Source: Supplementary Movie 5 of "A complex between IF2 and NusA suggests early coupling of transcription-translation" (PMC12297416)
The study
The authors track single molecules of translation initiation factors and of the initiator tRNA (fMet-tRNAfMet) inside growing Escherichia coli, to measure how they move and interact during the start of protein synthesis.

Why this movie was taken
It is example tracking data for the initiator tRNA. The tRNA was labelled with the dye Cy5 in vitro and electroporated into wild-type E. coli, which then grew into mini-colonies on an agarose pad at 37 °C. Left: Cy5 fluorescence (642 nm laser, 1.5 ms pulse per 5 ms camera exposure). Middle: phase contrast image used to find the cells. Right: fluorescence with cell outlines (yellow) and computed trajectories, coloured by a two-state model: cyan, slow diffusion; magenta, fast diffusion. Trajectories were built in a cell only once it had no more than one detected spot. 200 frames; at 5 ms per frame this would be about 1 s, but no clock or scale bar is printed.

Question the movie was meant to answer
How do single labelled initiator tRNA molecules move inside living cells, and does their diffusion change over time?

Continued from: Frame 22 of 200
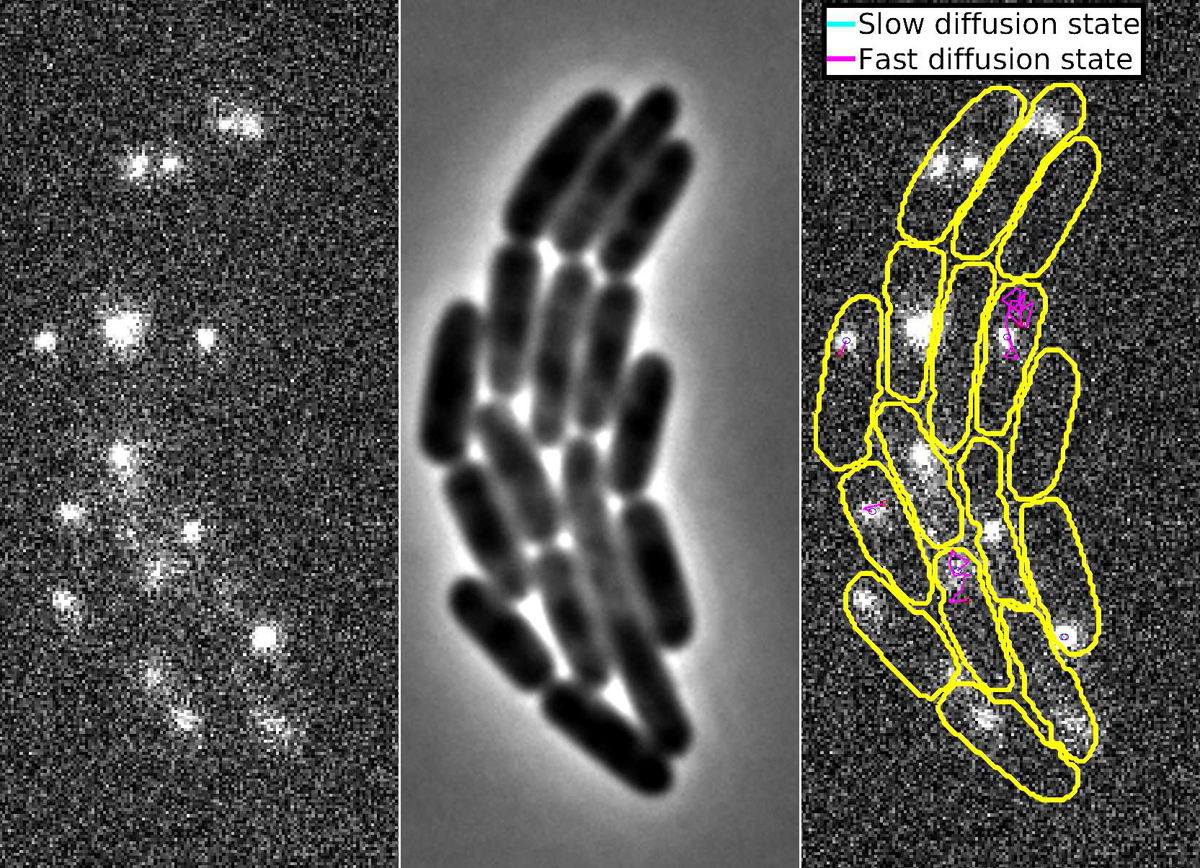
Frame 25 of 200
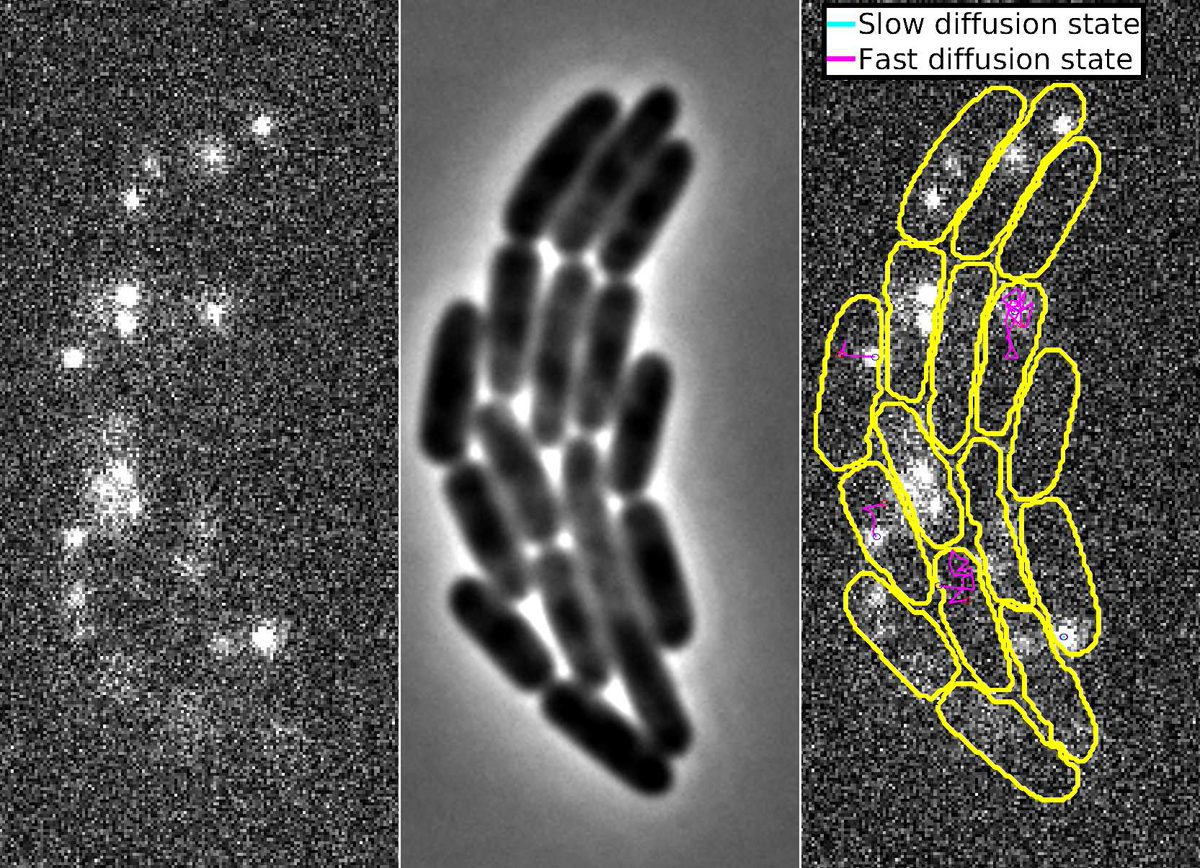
Initiator tRNA continues its rapid search over these 15 ms, and every tracked molecule except the fixed polar cluster is scored fast. The interior cell's tRNA, which had escaped to mid-cell, steps back into its familiar polar region within one exposure, lingers there and then blurs. Such a return suits a free molecule roaming back and forth within confining walls; repeated brief ribosome contacts remain possible but unproven.

In the left-edge cell, the labelled tRNA barely moves, dims, then crosses about half the cell's width in a single exposure, so a few small steps again proved a poor sign of binding. In the cell just below, the tRNA stays compact and creeps along the long axis in small steps, making it the best mobile candidate for transient ribosome association. The lower-left candidate weakens as its label fades and stretches.

In the cell beside the left-edge cell, the very bright spot splits into several, so it was probably a chance overlap of tRNAs. The polar cluster keeps its slow score and its place, but it has dimmed since the start, as if some of its dyes have bleached.

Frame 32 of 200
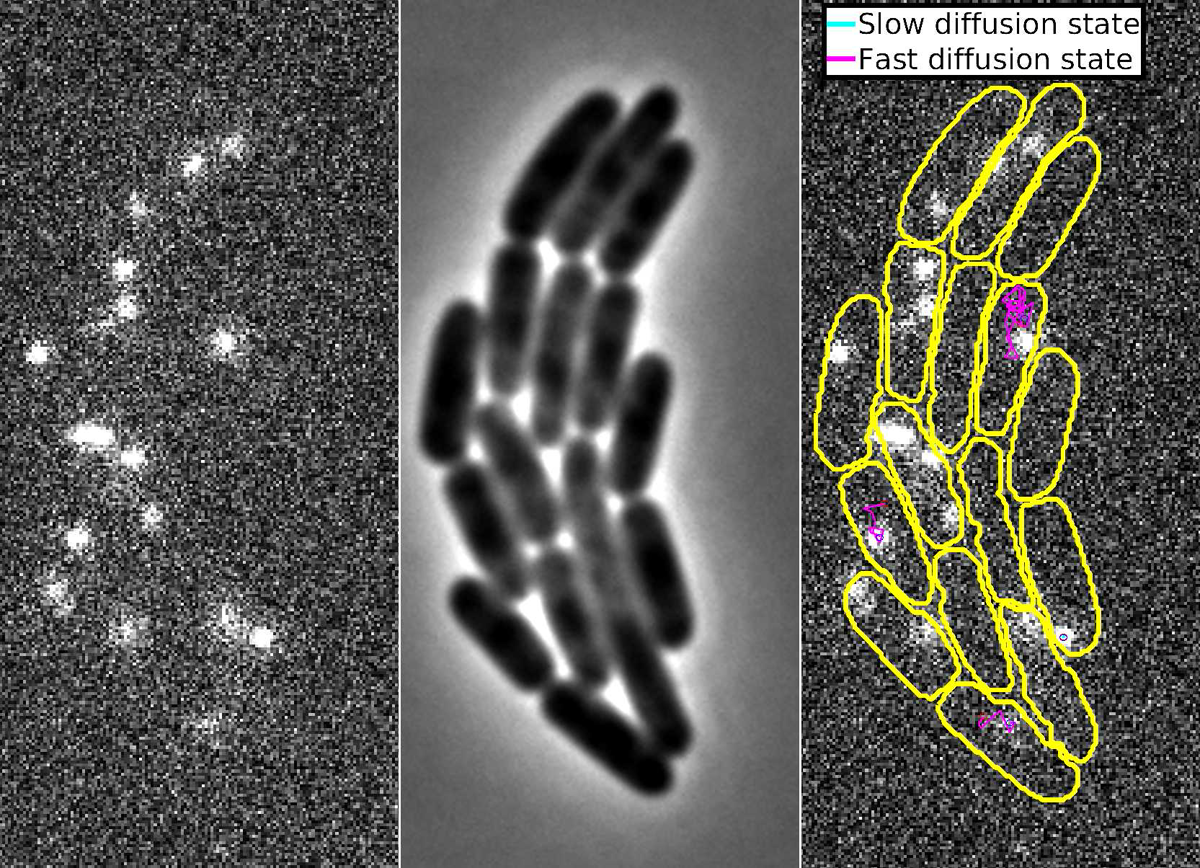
Initiator tRNA keeps diffusing quickly over these roughly 35 ms: apart from the fixed polar cluster, every tracked molecule is scored fast. The cell below the left-edge cell strengthens its case for a pause: its label blurs briefly, then stays compact and takes only small steps across several exposures, ending close to where it began. Transient contact with a ribosomal subunit could hold it there, but the fast assignment and the blur favour a mobile molecule making chance small steps.

The interior cell's tRNA alternates between sharp and hazy while wandering, and now lies back toward mid-cell, consistent with repeated roaming between pole and centre. In the bottom cell, a newly tracked tRNA zigzags within a limited region before fading.

The left-edge cell's label blurs and disappears, then a sharp spot emerges near the opposite side wall, either the same molecule returning or another tRNA. The lower-middle cell's track ends early, through bleaching, defocus or lost detection. The polar cluster stays immobile and scored slow while it dims further, so its dyes are being lost one after another without the rest moving.

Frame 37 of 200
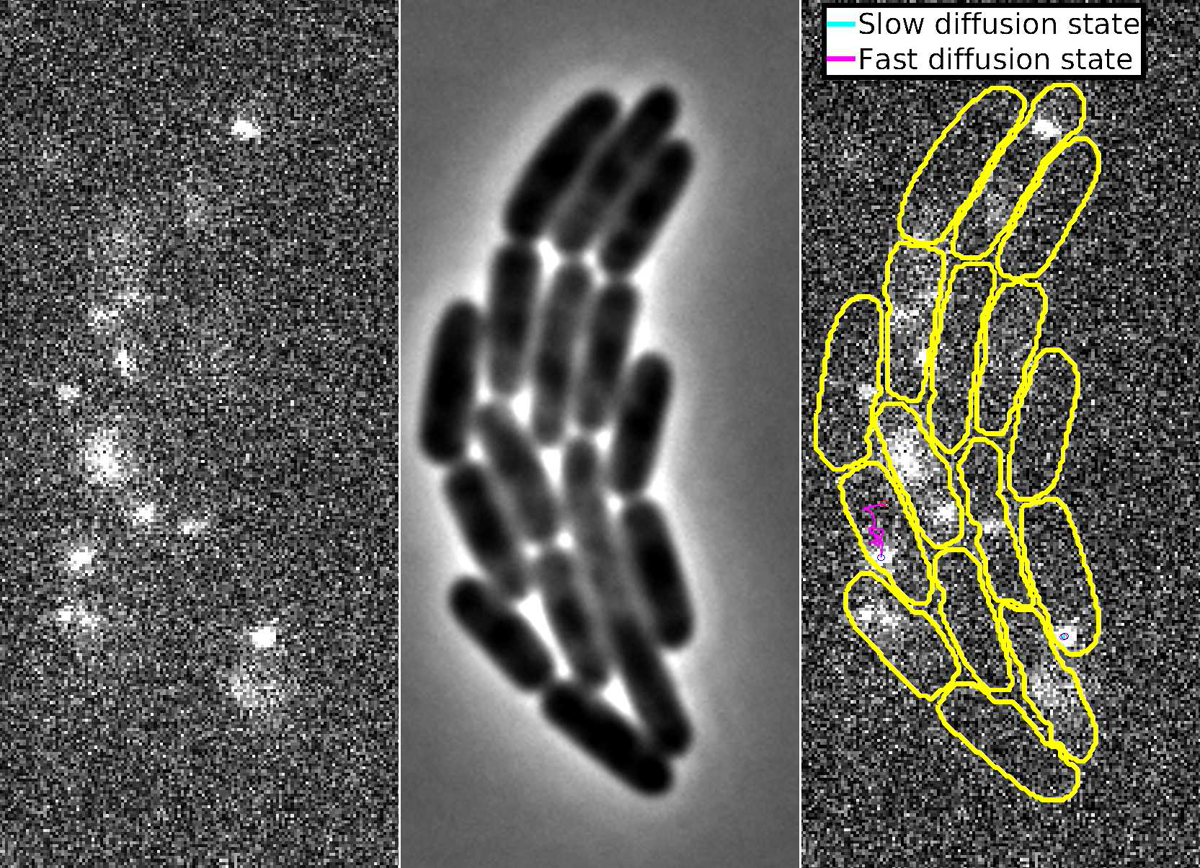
Initiator tRNA remains mostly in rapid search over these 25 ms. The one object scored slow is still the polar cluster, which stays fixed while another cell's label briefly overlaps it. Among moving tRNAs, the label in the cell below the left-edge cell stays compact through five exposures, moving by only a fraction of the cell's width, then takes a larger step along the long axis. This strengthens its case for a brief hold, perhaps on a small ribosomal subunit during initiation, followed by release. Its track is still scored fast, however, so chance small steps remain possible.

The interior cell's tRNA turns hazy, sharpens, then spreads into faint haze and loses its track. Lingering signal favours defocus or rapid motion over bleaching. The bottom cell's label sharpens for one exposure and then disappears with its track, so bleaching is likelier there, though defocus could do the same.

In the left-edge cell, signal blurs and re-forms farther along the long axis, as a freely diffusing tRNA would.

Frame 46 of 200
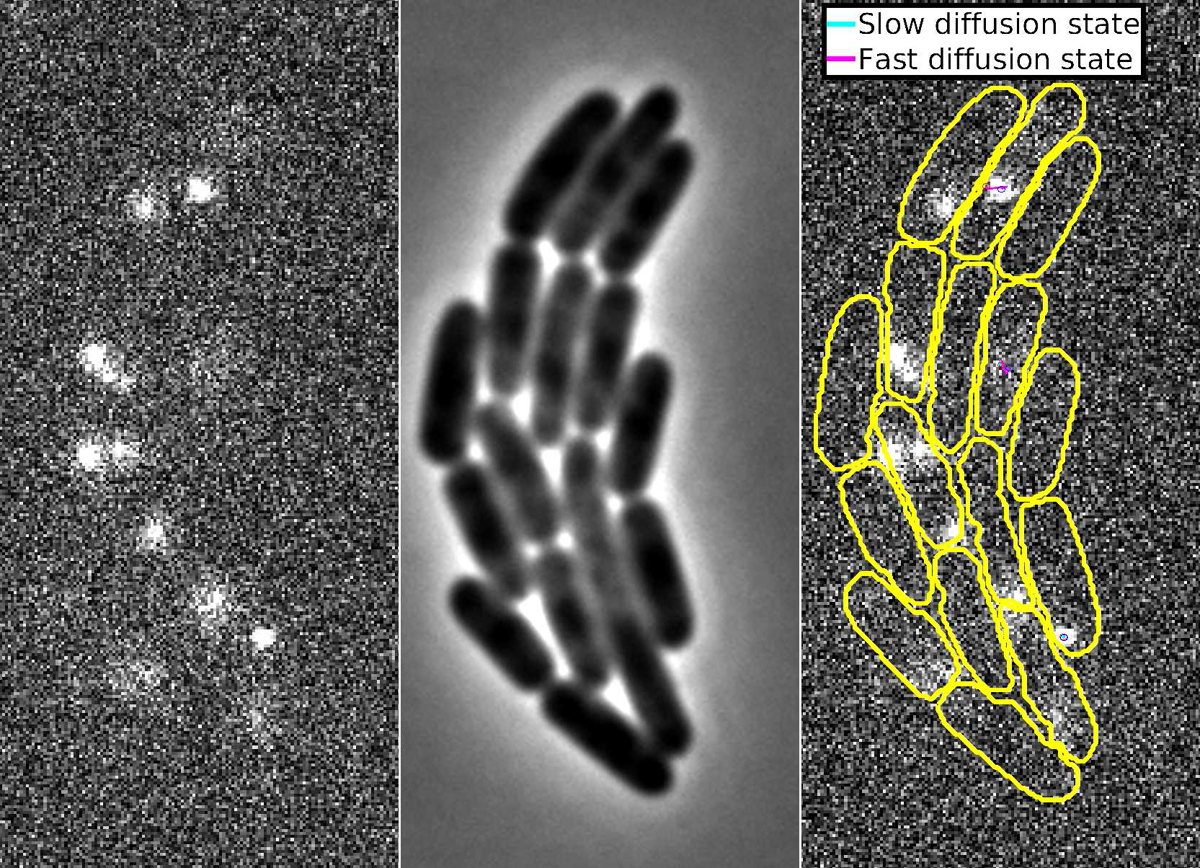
Initiator tRNA gives the first change of state within a single track over these roughly 45 ms. The interior cell's label returns as a faint, hazy spot near mid-cell; its first few steps, about 15 ms, are small and scored slow, and the track then turns fast as the label shifts back and forth. A very brief ribosome contact followed by release would look like this, but three short steps of a blurred spot are weak evidence. If it is the earlier molecule, defocus rather than bleaching had hidden it.

In the middle top cell, two labels become one as the polar spot fades, so tracking starts; the remaining tRNA crosses about half the cell's width and is scored fast. Near the inner pole of the multi-labelled cell between the left-edge cell and the colony centre, haze becomes a compact Cy5 label that keeps nearly the same place for about 25 ms, then shifts slightly and blurs. Ribosome association could hold it; so could chance small steps or exchange among that cell's tRNAs, and it is untracked.

The previous best candidate, below the left-edge cell, has vanished with its track, so bleaching or defocus leaves my suggested hold and release untested. The left-edge label is also gone. The polar cluster stays fixed and scored slow, but drops to well under half its starting brightness, so most of its dyes have probably bleached.

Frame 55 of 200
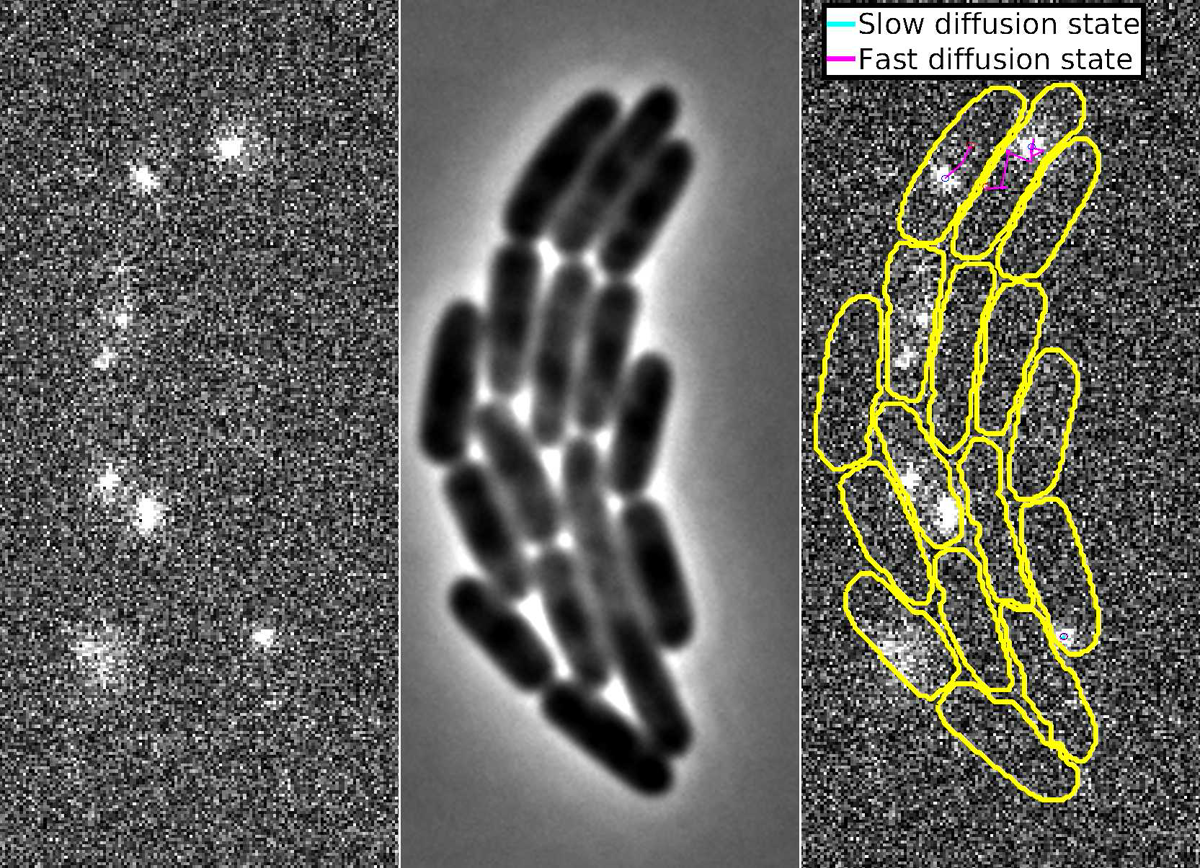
Most tracked initiator tRNAs still behave as fast searchers, while bleaching is probably thinning the visible pool. Over these roughly 45 ms, Cy5 labels disappear from several cells, including the interior cell, whose returned label sharpens briefly, scored fast, before vanishing with its track. Fewer dyes make more cells trackable: in the top outer cell a second label fades, and the remaining tRNA starts a fast track with a long step.

In the middle top cell, the tracked tRNA travels toward the outer pole and zigzags there, blurring to haze and then reappearing as a spot, as expected for free tRNA or tRNA in a small complex.

The slow candidate in the multi-labelled cell strengthens: a compact label remains near the inner pole, shifting by less than about half a cell width. Ribosome association could hold it, but this cell's other labels make exchange possible, and it is untracked. In the cell just below, bright signal spreads from one pole toward the other.

The polar spot is the exception, scored slow throughout and holding its position to within a few hundredths of a cell width. Its brightness has levelled off, so one or very few dyes may remain at a site that never moved as the others were lost.

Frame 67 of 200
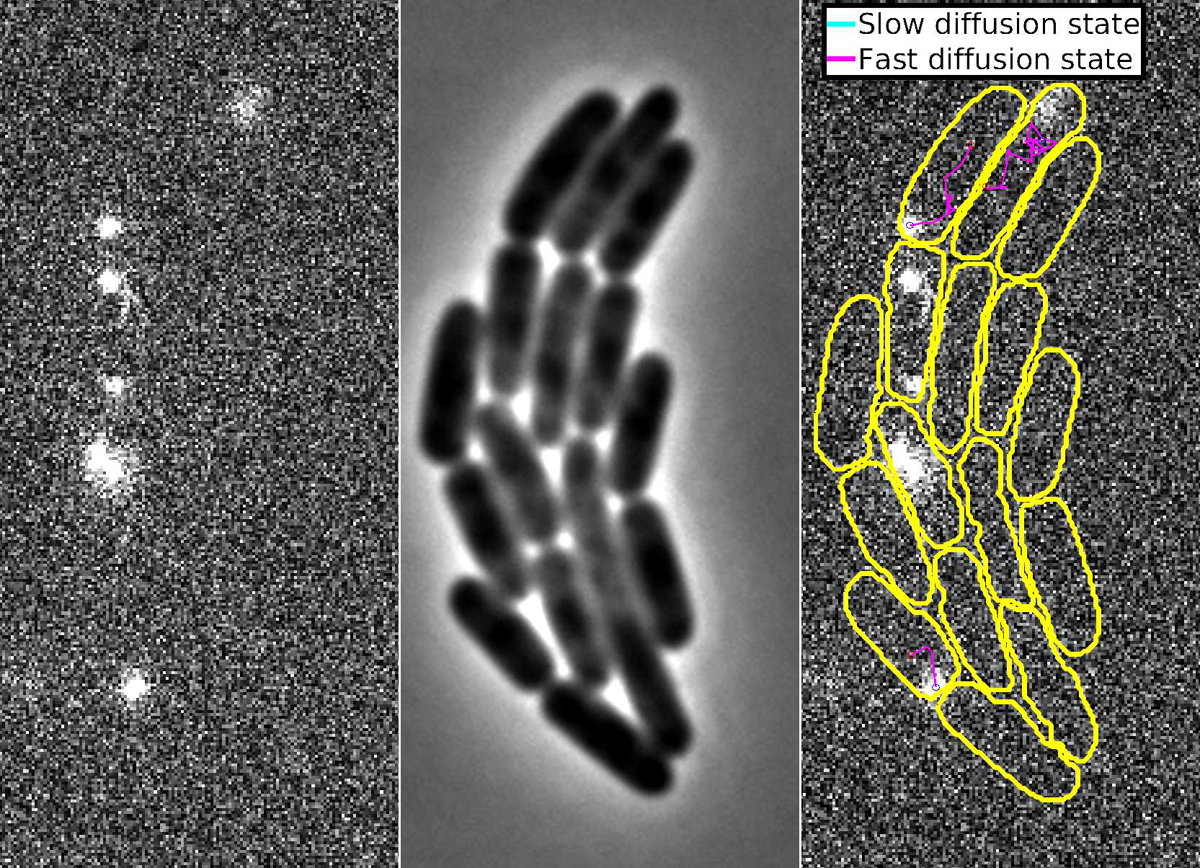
Initiator tRNA roams over most of a cell's length within these roughly 60 ms, as expected for free tRNA or tRNA in a small complex. In the top outer cell, the tracked molecule works its way along the long axis to the inner pole, blurring and sharpening as it goes. In the middle top cell, the tRNA turns repeatedly near the outer end, fades and returns, then reaches the pole as haze. Both are still scored fast.

The multi-labelled cell's slow candidate loses its case: its label edges to the inner pole, gives way to haze and is briefly missing before a spot reappears there. In the lower-left cell, two labels reduce to one, and a fast track begins toward the inner pole.

The polar spot, scored slow for about 0.25 s, goes dark for a single exposure, returns at full strength in the same place for one more, and is then gone. An off-on-off sequence like this is typical of one Cy5 dye blinking and then bleaching. The spot had held several dyes and lost them gradually, so the last one stayed at the same fixed site after its neighbours went dark. That still allows an aggregate or stuck dye, as well as tRNAs held on one anchored polyribosome.

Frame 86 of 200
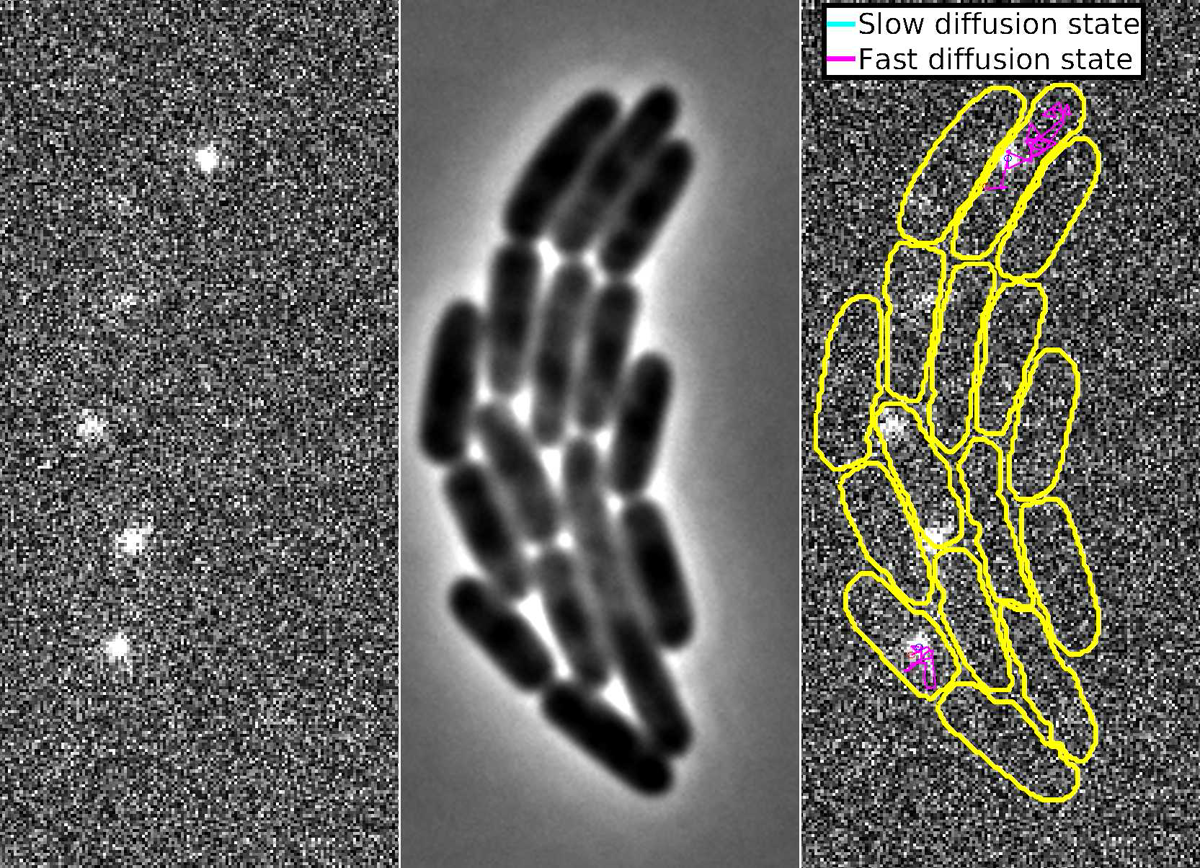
Initiator tRNA now divides between molecules roaming widely and a few lingering locally over these roughly 95 ms, though both remaining tracks are still scored fast. In the middle top cell, the tracked tRNA stays hazy at the outer pole, sharpens there, then travels back toward mid-cell, so its stay was reversible wandering or weak contact rather than lasting capture.

In the lower-left cell, the tracked tRNA moves inward, then stays compact and shifts only slightly for about 45 ms. Brief ribosome contacts could restrain it, but its fast score leaves chance small steps possible. Just below the multi-labelled cell, the very bright signal resolves into at least two labels, one held near the inner pole for a similar time, the other creeping toward the opposite pole. Ribosomes in E. coli are known to be enriched outside the nucleoid, including at the poles, so binding is plausible there; with two labels present, neither is tracked.

The top outer cell's tRNA lingers near the inner pole, blurs and loses its track. The multi-labelled cell dims to faint haze, from bleaching or defocus.

